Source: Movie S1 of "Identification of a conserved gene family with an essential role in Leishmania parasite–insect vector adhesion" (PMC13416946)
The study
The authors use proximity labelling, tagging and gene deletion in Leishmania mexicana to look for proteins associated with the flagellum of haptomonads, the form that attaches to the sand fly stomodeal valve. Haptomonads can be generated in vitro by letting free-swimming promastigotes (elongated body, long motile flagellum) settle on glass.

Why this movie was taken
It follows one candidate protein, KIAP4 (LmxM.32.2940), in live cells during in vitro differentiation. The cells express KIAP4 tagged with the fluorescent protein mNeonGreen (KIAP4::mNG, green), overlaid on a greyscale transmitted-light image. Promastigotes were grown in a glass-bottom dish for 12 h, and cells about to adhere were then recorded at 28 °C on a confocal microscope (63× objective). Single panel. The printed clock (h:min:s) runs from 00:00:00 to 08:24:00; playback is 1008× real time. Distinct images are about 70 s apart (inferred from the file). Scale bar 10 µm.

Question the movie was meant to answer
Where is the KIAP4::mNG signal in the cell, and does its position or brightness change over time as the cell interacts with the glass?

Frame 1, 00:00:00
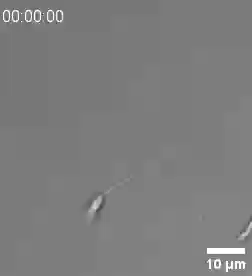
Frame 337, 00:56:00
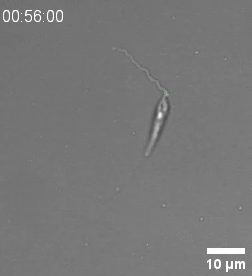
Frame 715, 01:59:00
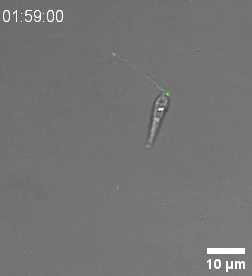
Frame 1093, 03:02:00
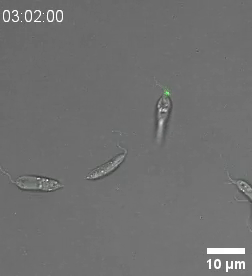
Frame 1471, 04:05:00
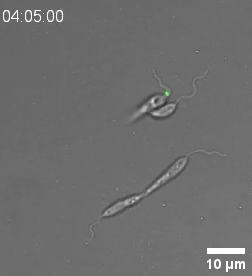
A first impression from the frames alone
KIAP4 gathers at probable contacts before the flagellum shortens, and the first focus is lost within minutes. Seen: a faint KIAP4 spot sits at a fixed distal bend from 0:02 to 0:18. It is gone by about 0:20-0:21, when the flagellum comes free, with no spot left on the glass or carried along the flagellum. A second spot appears at a new fixed bend by 0:43-0:45 and lasts more than 7 h. At that point the free flagellum is still about 17 µm long. Established: early adhesion of L. mexicana to glass is reversible, and the mature plaque comes later. Inference: KIAP4 may join a labile early contact that disperses on failure and matures only at some sites. That would place recruitment before flagellar disassembly.

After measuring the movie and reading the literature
First sticky spot fades before lasting attachment forms
In one filmed parasite, a glowing adhesion protein marked a first contact point on the flagellum for at least 16 minutes, faded from view within about two minutes as the cell came away, and later built up for good at a second point before the flagellum shortened.

This rests on one cell and one event. No contact readout, raw channel or second cell was available, so contact, cause and mechanism are untested.

A Leishmania cell settling on glass was first held at a bend near the end of its flagellum. A faint KIAP4 signal marked that bend in 17 of 17 kept frames from 0:02 to 0:18, against a background reading zero. It was about 5 um from the tip, slightly outside the bend on a thin extension, as the published still shows plainly.

Between 0:18 and 0:21 the body dropped flat and moved forward, the flagellum looped at the site and came away, and the colour disappeared. Nothing detectable stayed on the glass, and the stage had not moved. Colour returned at 0:43-0:45 at a point about 18 um off, with the flagellum still about 21 um long. That focus lasted and brightened to the end.

The first reader's observation is confirmed; its interpretation is partly supported. Recruitment before shortening is already in the paper: Fig. 3D labels these foci initial adhesion point and stable adhesion, before disassembly in stage iv. A failing first contact fits Yanase 2023, the nearest paper, where 3 of 10 cells adhered and then detached before disassembly. KIAP1 and KIAP3 also mark first contacts. What I did not find in the text read is a KIAP focus disappearing as a wild-type contact fails.

Several measurements limit the reading. Dispersal is not shown: the focus may sit on a streamer that was shed, or the protein may have spread below a display floor that zeroes weak colour; a weak tint lies along the shaft at 0:19. Loss and release fall in the same 2-3 frames, so their order is unknown. At site 2 the flagellum was already steady at 0:36-0:42 (SD 0.45-0.73 px, 7 frames) while the distal part swung (4.75 px), which would put attachment before visible KIAP4. But the proximal shaft was nearly as steady (1.18-1.75 px), the site was not specially fixed at 0:31-0:35, and the brightness test was inconclusive. A tip focus at 1:53-2:05 was also temporary, but during shortening.

The other movies opened cannot test this (0 of 2). I judge it an unreported detail of a known process, worth measuring in raw data from many landing cells.

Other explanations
These overlap, so figures are not exclusive.

1. Focus on a membrane streamer that was shed or lost (about 20%). For: signal off-axis on a thin extension; streamer release is described during probing. Against: no residue seen, but a floating streamer could leave between frames.

2. Protein stayed on the flagellum but fell below the display floor (about 25%). For: weak colour is zeroed by encoding; faint tint along the shaft in frame 115. Against: the flagellum lies flat and in focus after 0:19, and no focus is visible in any kept frame from 0:20 to 0:42.

3. Same contact slid along the flagellum, as in stage 3 (about 10%). For: the loop at 0:19 and the body moving up to near site 1. Against: the shaft leaves site 1 by 0:21 and the lasting anchor is 69 px (18 um) away.

4. Photobleaching (under 2%). Against: abrupt loss, and the second focus brightens for 7 h under the same imaging.

5. Stage drift or noise (under 2%). Against: debris fixed, background 0.

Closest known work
Nearest: PMC10195081 (Yanase 2023, eLife; opened). Same: in vitro haptomonad adhesion, first contact anywhere along the flagellum with membrane deformation and streamers, sliding and loops, and 3 of 10 cells that adhered then detached before disassembly. Differs: no adhesion-protein marker is described for that movie, and those cells swam away.

PMC11322530 (Nat Commun 2024; opened). Same: KIAP1 and KIAP3 spots at membrane deformations are the first sign of adhesion. Differs: the adhesion point is described as fixed with the body moving to it; unstable KIAP3 spots are reported only in KIAP1 or KIAP2 null cells; KIAP1 shows no FRAP recovery in plaques.

PMC11520290 (Crithidia 2024; opened): initial adhesion near the flagellum base, then shortening; no KIAP marker.

PMC13416946: source paper, opened.

Left as new: the disappearance of a visible KIAP4 focus with a failed contact, in one cell, followed by re-anchoring elsewhere.

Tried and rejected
Stage drift (debris fixed), bleaching (second focus brightens) and colour noise (background 0, 17 of 17 frames) rejected. Residue on glass: none seen, limited by the codec floor. Hidden signal at site 2 before colour: brightness test inconclusive, because the proximal shaft is as bright. Special fixation at 0:31-0:35: not found. Ridge tracing before 0:31 and automatic anterior-end tracking after about 0:36 failed and were not used. The step at frame 355 is not interpreted, as encoding may contribute. S2 and S4 are unsuitable as controls.

